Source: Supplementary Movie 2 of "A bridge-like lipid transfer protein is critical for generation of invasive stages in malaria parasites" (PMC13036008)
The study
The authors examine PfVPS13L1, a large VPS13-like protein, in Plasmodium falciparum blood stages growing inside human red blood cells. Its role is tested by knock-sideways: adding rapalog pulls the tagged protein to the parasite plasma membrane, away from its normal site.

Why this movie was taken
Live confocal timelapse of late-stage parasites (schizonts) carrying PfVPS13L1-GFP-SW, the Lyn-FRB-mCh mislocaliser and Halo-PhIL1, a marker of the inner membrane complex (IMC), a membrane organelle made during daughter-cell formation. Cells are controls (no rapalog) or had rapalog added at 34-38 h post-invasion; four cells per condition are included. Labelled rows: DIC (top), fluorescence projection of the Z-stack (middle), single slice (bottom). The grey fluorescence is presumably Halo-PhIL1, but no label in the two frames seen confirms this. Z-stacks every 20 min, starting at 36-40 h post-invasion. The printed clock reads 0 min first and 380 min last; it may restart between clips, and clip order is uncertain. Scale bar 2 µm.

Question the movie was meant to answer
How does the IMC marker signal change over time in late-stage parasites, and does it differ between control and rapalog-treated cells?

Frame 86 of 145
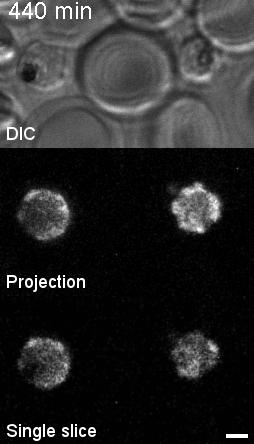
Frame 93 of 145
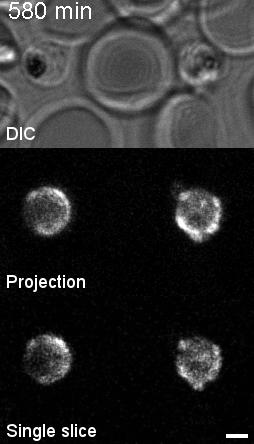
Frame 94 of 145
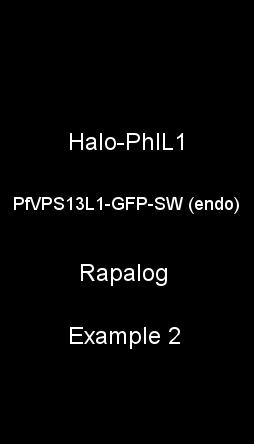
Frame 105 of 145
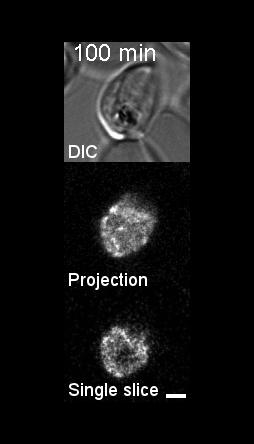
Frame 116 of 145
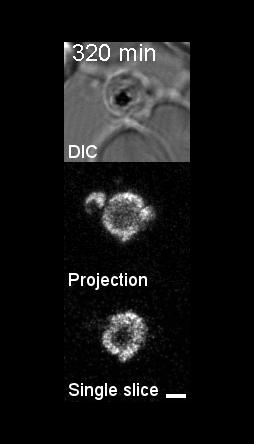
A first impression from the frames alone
Division fails in two separate steps: the host opens, then a lobed or granular body rounds up abruptly after a variable delay. Frames and notes: the host outline and the lobed body are not lost together. In the first pair, the right parasite loses its host by about 300 min but contracts only at 420-440, and the left one goes from opening to a smooth sphere within about 20-40 min. Example 2 loses its host at about 160 and is round only by 300; example 3 opens by 140 and is round by 180. The intermediate is granular in DIC (frames 82-84, 110-114, 133), and rounding then takes about one 20 min interval. Inference: a second event ends the lobed state, such as rupture of a remaining vacuole or host ghost membrane, loss of IMC or microtubule support, or plasma membrane tension reopening incomplete furrows. The first step could be haemoglobin leakage rather than true egress.

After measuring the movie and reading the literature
Undivided parasites compact, sometimes long after host opening
When malaria parasites fail to split into daughters, the leftover body pulls into a compact, rounder mass; in two of four cells this came about two hours after the red cell outline had vanished, and in the other two within 20 minutes.

The test that would decide the mechanism, host and vacuole membrane markers at fast imaging, cannot be run on this movie, and one of four cells fits my reading poorly.

Malaria schizonts normally split into daughters and burst from the red cell. Here PfVPS13L1 was pulled away late, the IMC grew poorly and division failed. The first reader proposed two steps in every cell: the host opens, then after a delay a lobed body abruptly rounds.

What is seen: 4 of 4 rapalog bodies become compact after the host outline is lost, and 0 of 4 controls do. The gap is long in 2 of 4: example 1 right (300 to 440 min) and example 2 (160 to 300). The other two take one frame. Contraction in one step survives three thresholds in 2 of 4: about 25% in example 1 right and about 30% in example 3, part of it shed bodies. In example 1 left the drop is no larger than an earlier fluctuation; example 2 shrinks gradually. The smooth ball is not always final: example 3 opens into a crescent and example 1 right stays polygonal. The granular lobed stage also occurs in a control for one frame.

What I infer: the long gap lies between host lysis and physical release, the body being held by a ghost or vacuole membrane. In 3 of 4 cells displacement or shedding comes within 20-40 min before compaction. Example 1 right jumps about 2 µm twice while its neighbour stays still. Against this, example 2's largest displacement comes 100 min before its ring; example 1 right's outline was already regular before contraction; its signal rose 25% at 420, so part of the shift may be in depth; and both example 1 cells change at 420, so a shared disturbance is possible. Early haemolysis from imaging or poor health remains open, and four controls cannot exclude it. I give delayed release about 45%.

The paper reports faulty egress with a large residual body and shows the lobed stage. Its plot stops at rupture; Fig. 8 shows why nothing disperses, and the Fig. 9 model has no egress step. The gap and the compaction were not found in what I read.

Nearest is PfMOP, where an IMC defect leaves merozoites on a residual body after normally timed rupture. PfCINCH and actin mutants are similar. SERA5 loss holds merozoites in residual membranes, and LCAT loss delays egress steps. What remains is a small, descriptive addition: compaction in four cells and a long gap in two.

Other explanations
1. Early haemolysis from illumination, mounting or sick cells, then decay. For: R1 right loses its host while IMC signal is still in stripes and patches; 2 of 4 cells only; R3's ring later breaks down. Against: 0 of 4 controls do it, too few to exclude. Untested: no laser-dose or lysed-control data. About 30%.

2. Continuous slow collapse. For: R2 shrinks over about 100 min. Against: one-interval drops in R1 right and R3 at all thresholds. About 10%.

3. Internal trigger (loss of IMC or microtubule support, membrane tension) without a membrane break. For: R1 right's outline becomes regular before it contracts. Against: sudden whole-body displacement. Untested. About 10%.

4. Focus or drift as the whole explanation. For: summed signal changes 18-25% at 420 in both R1 cells, in opposite directions; DIC focus varies at 300 and 500. Against: adjoining cell still in x and y, DIC and fluorescence agree, duplicate frames only at title cards. About 5%.

5. Field disturbance at 420 in R1, where one cell opens and the other moves. Only one field, cannot be separated from coincidence; it would explain R1 right's release time and not the delay in R2.

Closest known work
Nearest: PMC4853479 (opened, passages), PfMOP knockdown. Same: IMC fails, rupture at normal time, merozoites and an agglomerate stay on the residual body. Left as new: a gap between host opening and compaction (2 of 4 cells) and compaction itself (4 of 4).

PMC6522492 (opened, passages): PfCINCH-deficient parasites, 25 of 25 egress events with attached daughters, one large cell with 11 nuclei. No later compaction in passages read.

PMC10325081 (opened, passages): LCAT-null schizonts show clear delays between egress steps and clumped merozoites. Same: delay. Differs: no reported IMC defect in passages read.

PMC5500368 (opened, passages): SERA5 loss gives premature host rupture with merozoites transiently held in residual bounding membranes. Same idea of retention.

PMC5557482 (opened, passages): actin-1 knockout, explosive egress, conjoined merozoites on the food vacuole.

PMC10317984 (opened, passages): PfPPP8, agglomerates under E64; 20 min live imaging.

PMC11731718 and PMC13183284: seen in search only, on vacuole rounding and vacuole rupture in egress.

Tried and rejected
Two-step course in all four cells: rejected, 2 of 4 open and compact within one interval. Abrupt contraction in all four: rejected, robust to threshold in 2 of 4. Smooth sphere as final state in all: rejected, R3 breaks down and R1 right is polygonal. Granular body as rapalog-only: rejected, control 1 shows it. Stage drift for the R1 jumps: rejected in x and y; a depth shift is not excluded. Conserved signal as proof of reshaping: weakened, summed projections move 18-25% between frames. DIC texture as a lysis clock: follows focus. Same area measure on controls as a null: spoiled by mask errors of 53-59% (control 1 left frame 13, control 1 right frame 9, control 2 left frame 43) and cut off before control 2 right. Searches for later compaction found none.

